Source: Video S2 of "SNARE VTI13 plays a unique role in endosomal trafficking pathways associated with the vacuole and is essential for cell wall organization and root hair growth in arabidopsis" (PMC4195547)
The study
The authors examine VTI13, a member of the VTI family of SNARE proteins (proteins needed for vesicle fusion with target membranes), in root hairs of Arabidopsis thaliana, using mutants, GFP-tagged protein and drug treatments.

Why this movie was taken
It is one of a set of three comparing vehicle (DMSO) and two cytoskeletal drugs. A 5-day-old seedling expressing GFP-VTI13 from the 35S promoter was kept for 2 h at room temperature in 10 µM oryzalin, which depolymerises microtubules, and imaged live in that medium by laser scanning confocal microscopy (63x oil objective). One root hair is shown, its tip at the right, in three stacked panels: top, GFP-VTI13 fluorescence (green, showing where the fusion protein is); middle, transmitted light; bottom, overlay of the two. Scale bar 5 µm. 70 frames; no clock is printed and the frame interval is not given. The treatment is identified from the file number, as the frames carry no drug label. The figure legend for this experiment describes the plants as vti13 mutants complemented with the construct.

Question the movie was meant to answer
How is the GFP-VTI13 signal distributed in the root hair, and how does it behave over time, under oryzalin?

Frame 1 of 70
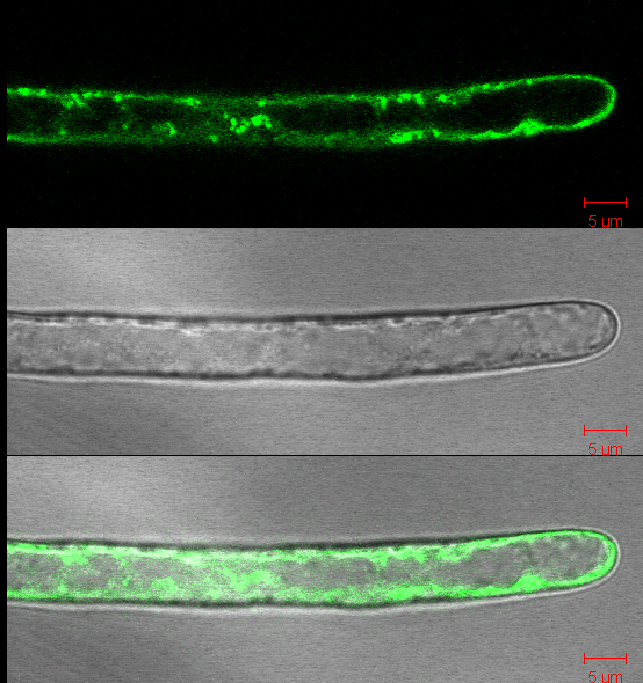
A root hair is a single epidermal cell that elongates at its tip, where vesicles deliver membrane and wall material. Behind the tip, a large vacuole supplies turgor and presses the cytoplasm into a thin layer. Actin cables carry most organelle traffic in root hairs, while microtubules mainly help keep growth direction stable. VTI proteins are Qb-SNAREs, which pair with partner SNAREs to fuse membranes along endosomal and vacuolar routes. Oryzalin therefore asks whether GFP-VTI13 compartments need microtubules to keep their arrangement and movement.

After 2 h in the drug, the hair is intact, with a smooth, rounded apex. GFP-VTI13 lines the cell periphery as an almost continuous layer, right around the tip, and also marks bright puncta, roughly a micrometre or less across, clustered in the cortex and in a cytoplasmic patch across the shank. The puncta are probably endosomal or trans-Golgi compartments. The unlabelled spaces are probably vacuole lumen, which would make the peripheral layer largely tonoplast, but plasma membrane lies too close to exclude. One such space reaches almost to the apex, with no broad cytoplasmic cap, suggesting slow or finished growth. Microtubules are unlabelled, so their loss is assumed, and 35S-driven expression may broaden the distribution.

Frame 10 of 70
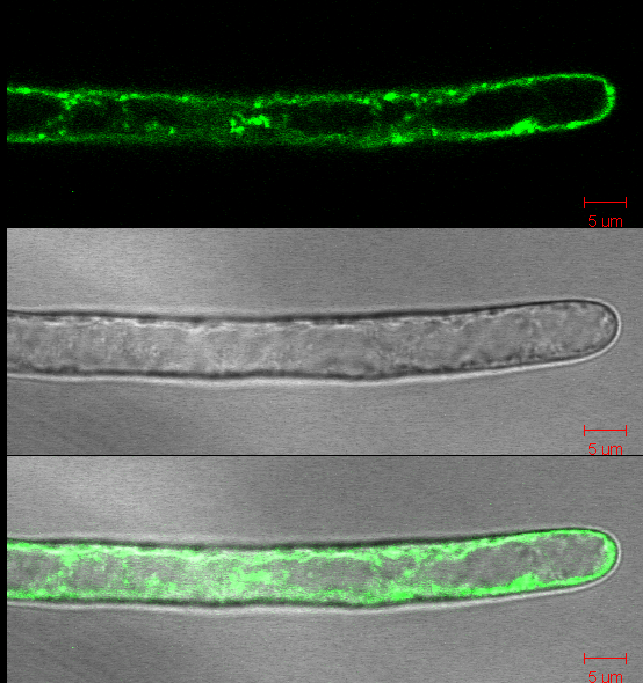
The GFP-VTI13 compartments keep rearranging in oryzalin, but mostly locally. Between the two dark spaces behind the apical one, labelled strands with puncta along them become clearer from about frame 5, now crossing the hair where the interior had looked more open. This fits thin cytoplasmic strands, bounded by tonoplast, that separate vacuole lobes and carry endosomal or trans-Golgi bodies, although a strand drifting into the optical section would look the same. Nearby, the large cortical cluster shrinks and dims, so its members have probably dispersed or left the focal plane. The mid-shank cluster stays put while its puncta regroup into a more linear arrangement, and the subapical cortical mass persists with small shape changes.

Such remodelling after microtubule loss would probably rest on actin and myosin, though actin is not visible here. The peripheral layer still encircles the apex, and the tip has not measurably advanced, in keeping with slow or finished growth.

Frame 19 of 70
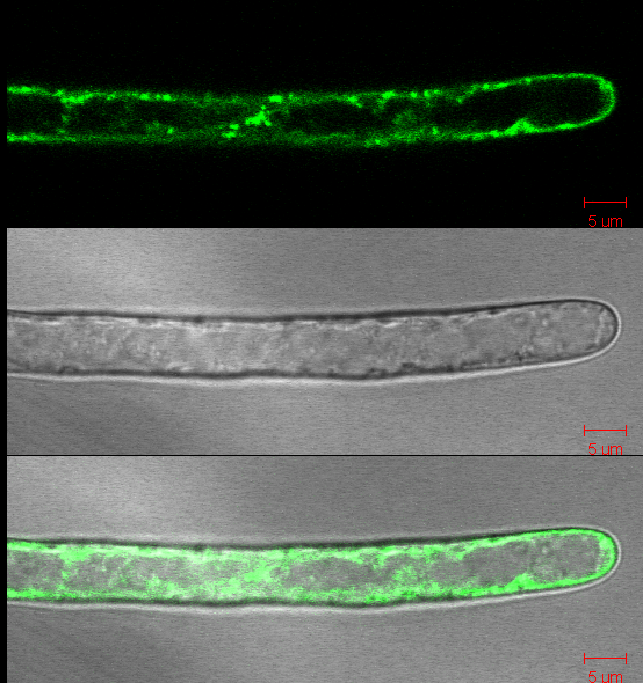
GFP-VTI13 compartments now travel along the hair as well as rearranging in place. On one flank behind mid-shank, a cortical cluster divides at about frames 14 to 16, and its leading part moves roughly 5 µm toward the hair base by frame 19, with a second part following. Ahead of them, another punctum moves about 3.5 µm the same way into a flank cluster farther back, and nearer the tip one slides baseward by about 3 µm. The steps connect from frame to frame, so this is transport rather than drift through focus, and it was probably driven along cortical actin, which is not visible here.

At mid-shank, the compact group spreads into an oblique chain that nearly spans the hair, mostly between frames 10 and 15. It runs beside a dark, probably vacuolar, lobe, so these puncta probably sit in a cytoplasmic bridge; actin-based movement, a tonoplast shift or a tilt of the bridge could each realign them.

Nearer the tip, the beaded strands give way to a hazier patch, so that partition is transient or out of focus. The subapical mass narrows to a small inward peak, and bright stretches of the apical layer slide from the tip onto the flanks. Directed movement thus persists in oryzalin without measurable tip advance.

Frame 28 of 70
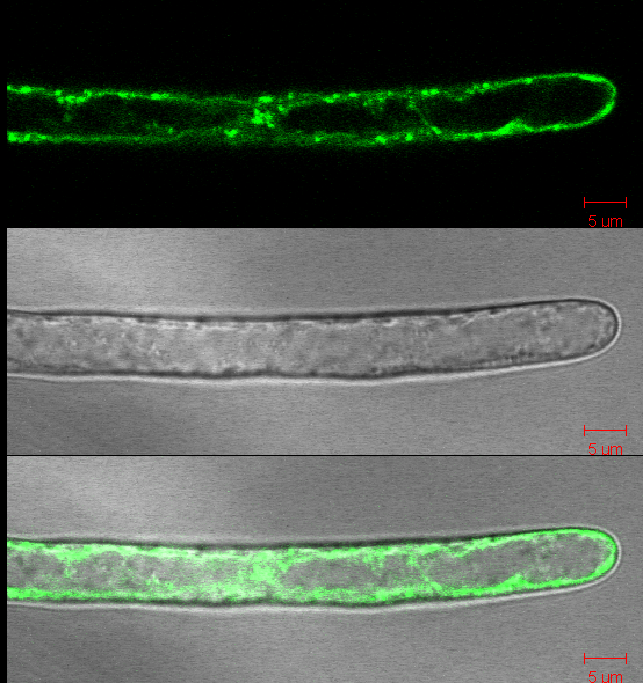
The vacuole lobes near the tip are again separated by a distinct GFP-VTI13-labelled boundary. The hazy patch resolves into a curved strand around frame 23, and by frames 25 to 28 this is a thin, nearly straight oblique line, a few micrometres long, joining the two cortices. So the bridge noted earlier may never have gone; it may have been tilted or out of focus. Plasma membrane would not be expected to cross the cell interior, so this line strengthens the case that some GFP-VTI13 is on the tonoplast. It is probably a narrow transvacuolar strand, or two lobes' membranes pressed together, and its straightening suggests tension, although a change in focal position could contribute.

At mid-shank, the oblique chain breaks up: most puncta gather into a compact cluster toward one flank by frames 25 to 28, leaving one or a few at the opposite cortex. The subapical peak becomes lower and broader. Local remodelling thus continues in oryzalin, without measurable tip advance.

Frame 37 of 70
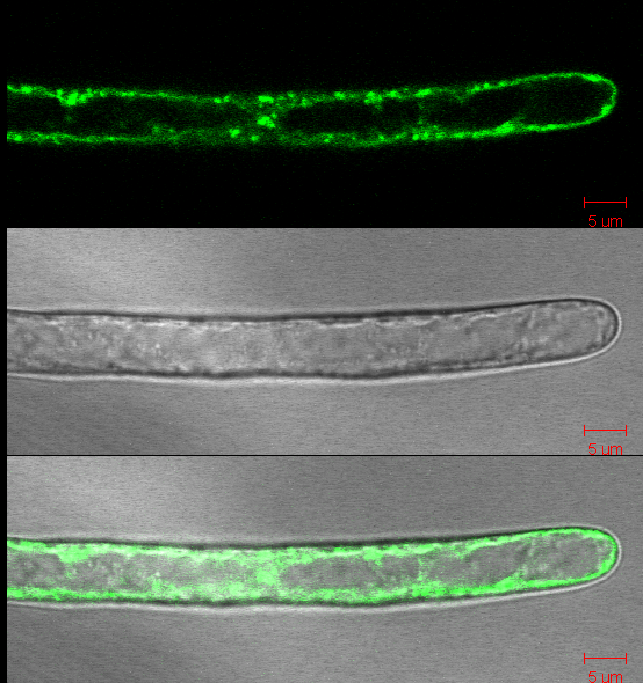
The mid-shank GFP-VTI13 cluster loosens, and at least one compartment leaves the bridge for the cortical cytoplasm. From about frame 33 the compact group resolves into a cortical subgroup and another nearer the cell centre, clearly separated by frame 37, with puncta still near the opposite cortex. Most shift by only a micrometre or two. One punctum at the edge, however, detaches at about frame 34 and runs along the flank toward the hair base, some 4 µm by frame 37, when it appears as two spots. The bridge therefore holds most compartments only loosely and releases some to axial transport.

Farther back on the same flank, a cortical cluster brightens as puncta arriving from the tipward side move into it over a few micrometres. This baseward delivery explains its growth better than a change of focus.

Nearer the tip, the thin oblique strand becomes fainter, more beaded and more nearly transverse. Its attachments have probably slid along the cortex, although a different level of the same sheet could look similar. The small inward wedge on the cortex ahead of it persists, probably a cytoplasmic corner beside the apical vacuole lobe. The apex stays in place, so transport continues in oryzalin without measurable growth.

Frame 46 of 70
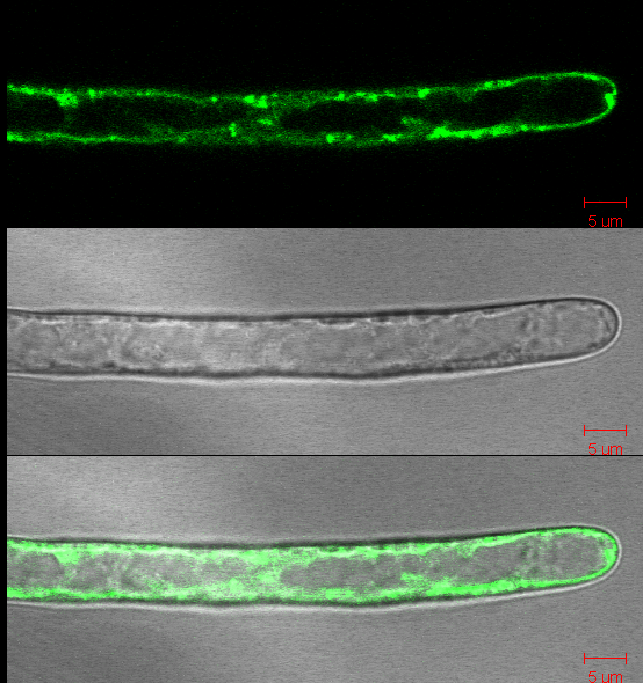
The vacuole surface near the tip is reshaped as a second strand collapses. GFP-VTI13 first marks the known partition as a beaded, broken line. Behind it, a short projection from the opposite cortex lengthens into an oblique strand at frames 43 to 44, loses its cortical attachment by frame 45, and folds tipward about 4 µm to join the partition's stub. The projection left at frame 46 is therefore probably both strands together. Retraction of a transvacuolar strand would explain this, but a sheet leaving the optical section might too, so these frames cannot show that lobes fused.

Beside that stub, compartments converge. A bright cortical group moves tipward by about 3.5 µm while the subapical mass ahead of it edges back, and together they form a long band, brightest at its rear from about frame 42. At the apex, a bright patch slides about 2 µm round the tip to its pole. Signal along the whole tip hardly rises, so this is mainly redistribution, and the tip does not advance.

The mid-shank inner subgroup dims while the cortical one brightens, as if some puncta had joined it, and the punctum that left earlier now pauses on the flank. In oryzalin, compartments thus alternate between runs and rests, probably on actin.

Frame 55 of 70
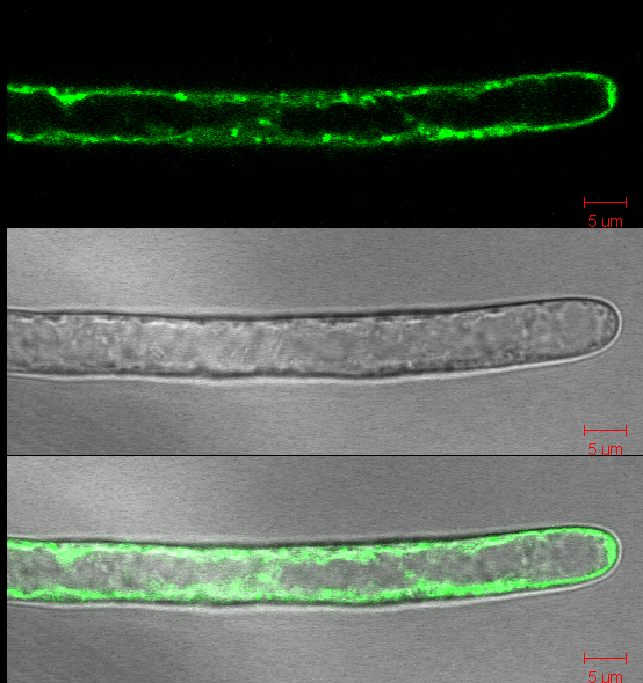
The flank cluster of the mid-shank bridge disperses because its GFP-VTI13 compartments leave toward the hair base. The leading group separates by frame 48, runs along the cortex fastest between frames 48 and 52, and has covered about 8 µm by frame 55. The rest follows more slowly, some 3 µm behind the original spot by then. The inner punctum and those toward the opposite cortex hold their places. Compartments a few micrometres apart thus differ in mobility, perhaps because some are tethered while others engage actin cables in the cortex. The movement can be followed in every frame, so it is long-range transport surviving oryzalin, with speed changes typical of stop-and-go organelle traffic.

Nearer the tip, the stub gives way to a thin, beaded, curved strand reaching farther across the hair. It may be the same partition bending back into view or a new strand, since two strands had merged at this base. The subapical band shortens and thins on its apical side, and the apical patch spreads into a crescent. The tip still does not advance, so GFP-VTI13 membrane is being redistributed without measurable growth.

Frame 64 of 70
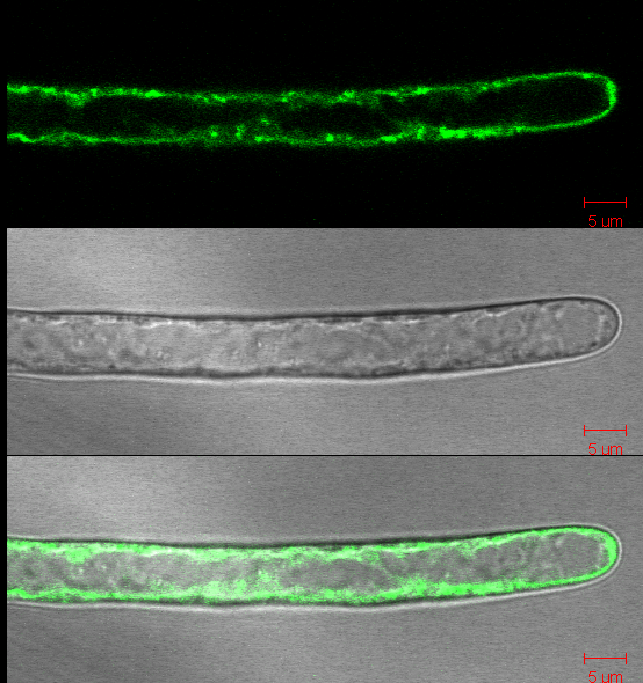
Baseward and tipward traffic now run on opposite flanks of the root hair. The GFP-VTI13 group that left the mid-shank bridge keeps moving toward the base along its flank, about 3 µm more by frame 64, as it stretches into smaller pieces. Along the other cortex, a punctum moves about 3 µm tipward over the same frames, rising slightly inward as it nears the bridge. Its path is continuous from frame to frame, so it moved rather than brightened in place. Opposite directions on two flanks fit the circulating streaming known from Arabidopsis root hairs, where organelles follow actin bundles (PMC3953408).

Far back in the shank, the largest remaining flank cluster holds its form until about frame 59, then narrows and dims by frames 63 to 64. Its compartments have probably spread along the thin cytoplasmic layer, though some may have left focus. In the bridge, the inner punctum and a nearby outer one barely move, so resting and mobile compartments coexist.

Nearer the tip, two thin strands show at frames 59 to 60, meeting at one base, and by frame 64 a faint curved one nearly spans the hair. This favours persistent partitions over lobe fusion. A bright group at the base separates from the subapical band, and the apex does not advance.

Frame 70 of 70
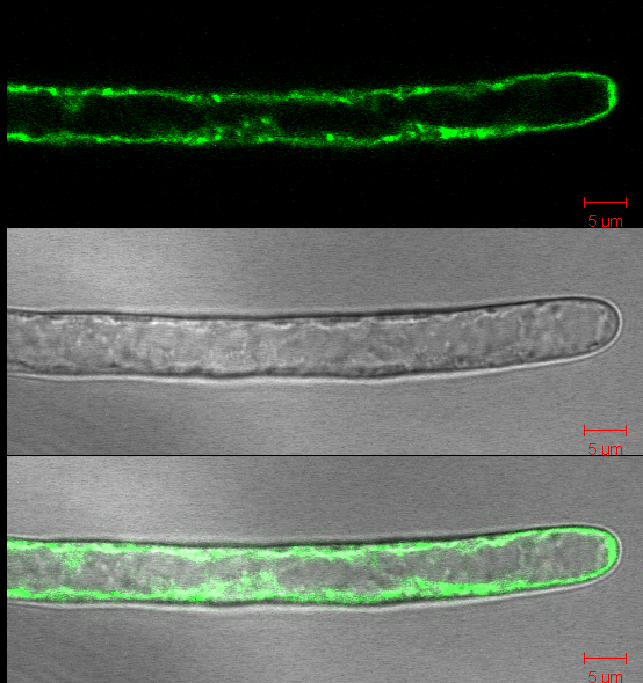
The mid-shank bridge reshuffles part of its GFP-VTI13 once more. The outer of the two resting puncta divides between frames 64 and 68, and its pieces shift by about a micrometre, while the inner one stays put and dims. New signal gathers on the cortex behind them, so by frame 70 a loose sloping chain runs from that cortex up to the inner punctum. A cortical punctum several micrometres tipward also holds its place, so mobility differs locally. On the opposite flank, the baseward group moves another 2 to 3 µm, then rests from about frame 67, roughly 14 µm from where it left the bridge.

Farther back, the remnant of the flank wedge becomes a hazy inward projection, probably cytoplasm between vacuole lobes, or a strand tilting into focus. Nearer the tip, the curved partition fades to its bright base and a faint stub opposite, while the subapical band and apical crescent persist.

Over the whole movie, the peripheral layer remains and compartments both jostle and travel without measurable tip advance. Intact microtubules are thus probably not required for this pattern or for long-range movement. Oryzalin at this dose also reorganises actin in Arabidopsis root hairs, leaving cortical bundles on which mitochondria still move fast but pause more often (PMC2694364), so its effects need not be on microtubules alone.

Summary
A root hair's vacuole presses the cytoplasm into a thin cortical layer, with strands and bridges between its lobes. VTI-family SNAREs support membrane fusion along endosomal and vacuolar routes. Under oryzalin, GFP-VTI13 marks a peripheral layer, probably largely tonoplast, and mobile puncta, probably endosomal or trans-Golgi. No clock is given, so times are frame numbers.

Puncta repeatedly travel along the hair. On one flank they move mainly toward the base: about 5 µm in frames 14–19, about 4 µm in frames 34–37, and about 14 µm in frames 46–67, when the mid-shank bridge sheds its flank cluster. On the other flank, behind the subapical region, some move tipward (frames 37–46 and 55–64). The bridge's remaining puncta shift from a cluster (frame 1) to an oblique chain (15–19), a cluster (25–28), subgroups (37) and a loose chain (70). Strands between vacuole lobes near the tip sharpen by frames 25–28, collapse together by 46, reappear by 55–64 and fade by 70, at least in this optical section. A subapical band forms by convergence (37–46), and bright stretches slide round the apex. The peripheral layer persists and the tip does not measurably advance.

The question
The movie answers this largely. GFP-VTI13 lines the periphery around the apex throughout (frames 1–70) and marks puncta in the cortex and cytoplasmic bridges. A labelled line across the interior (frames 25–28) supports some tonoplast localisation, in keeping with the Golgi, trans-Golgi and vacuole-membrane sites reported for VTI13 in root hairs (PMC8964185), but the peripheral layer alone cannot be separated from plasma membrane. Puncta jostle and also make runs of many micrometres, in both directions. The pattern and long-range motion therefore persist after oryzalin treatment. The companion vehicle movie likewise shows long runs in both directions, whereas the latrunculin B movie shows almost none, pointing to actin as the main track. Each is a single hair, speeds cannot be compared without frame intervals, and microtubule loss is not shown. Oryzalin also alters actin in these cells (PMC2694364), so a modest effect remains possible.

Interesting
First, movement is sorted by flank: mainly baseward on one side, while some compartments move tipward on the other. This fits circulating streaming on oppositely directed actin bundles, as described for other organelles (PMC3953408). The runs are clear; the circulation is a moderate inference from one optical section. Fast stacks with an actin marker, timed frames and a graded actin drug would test it.

Second, two strands near the tip merge and later separate again (frames 43–46, 59–60). The vacuole may have lobes with flexible, persistent partitions, or strands may break and re-form. The collapse is fairly clear, persistence less so. Fast z-stacks with a tonoplast marker and a lumenal dye, plus photobleaching of one lobe's dye, would test whether lobes connect.

Third, the mid-shank bridge keeps an almost stationary inner punctum while neighbours leave (frames 34–70). Something may anchor the cytoplasm there, perhaps a nearby nucleus or an actin scaffold. The persistence is fairly clear; the anchor is a guess. Nuclear and actin markers, with an actin-disrupting drug, would test it.

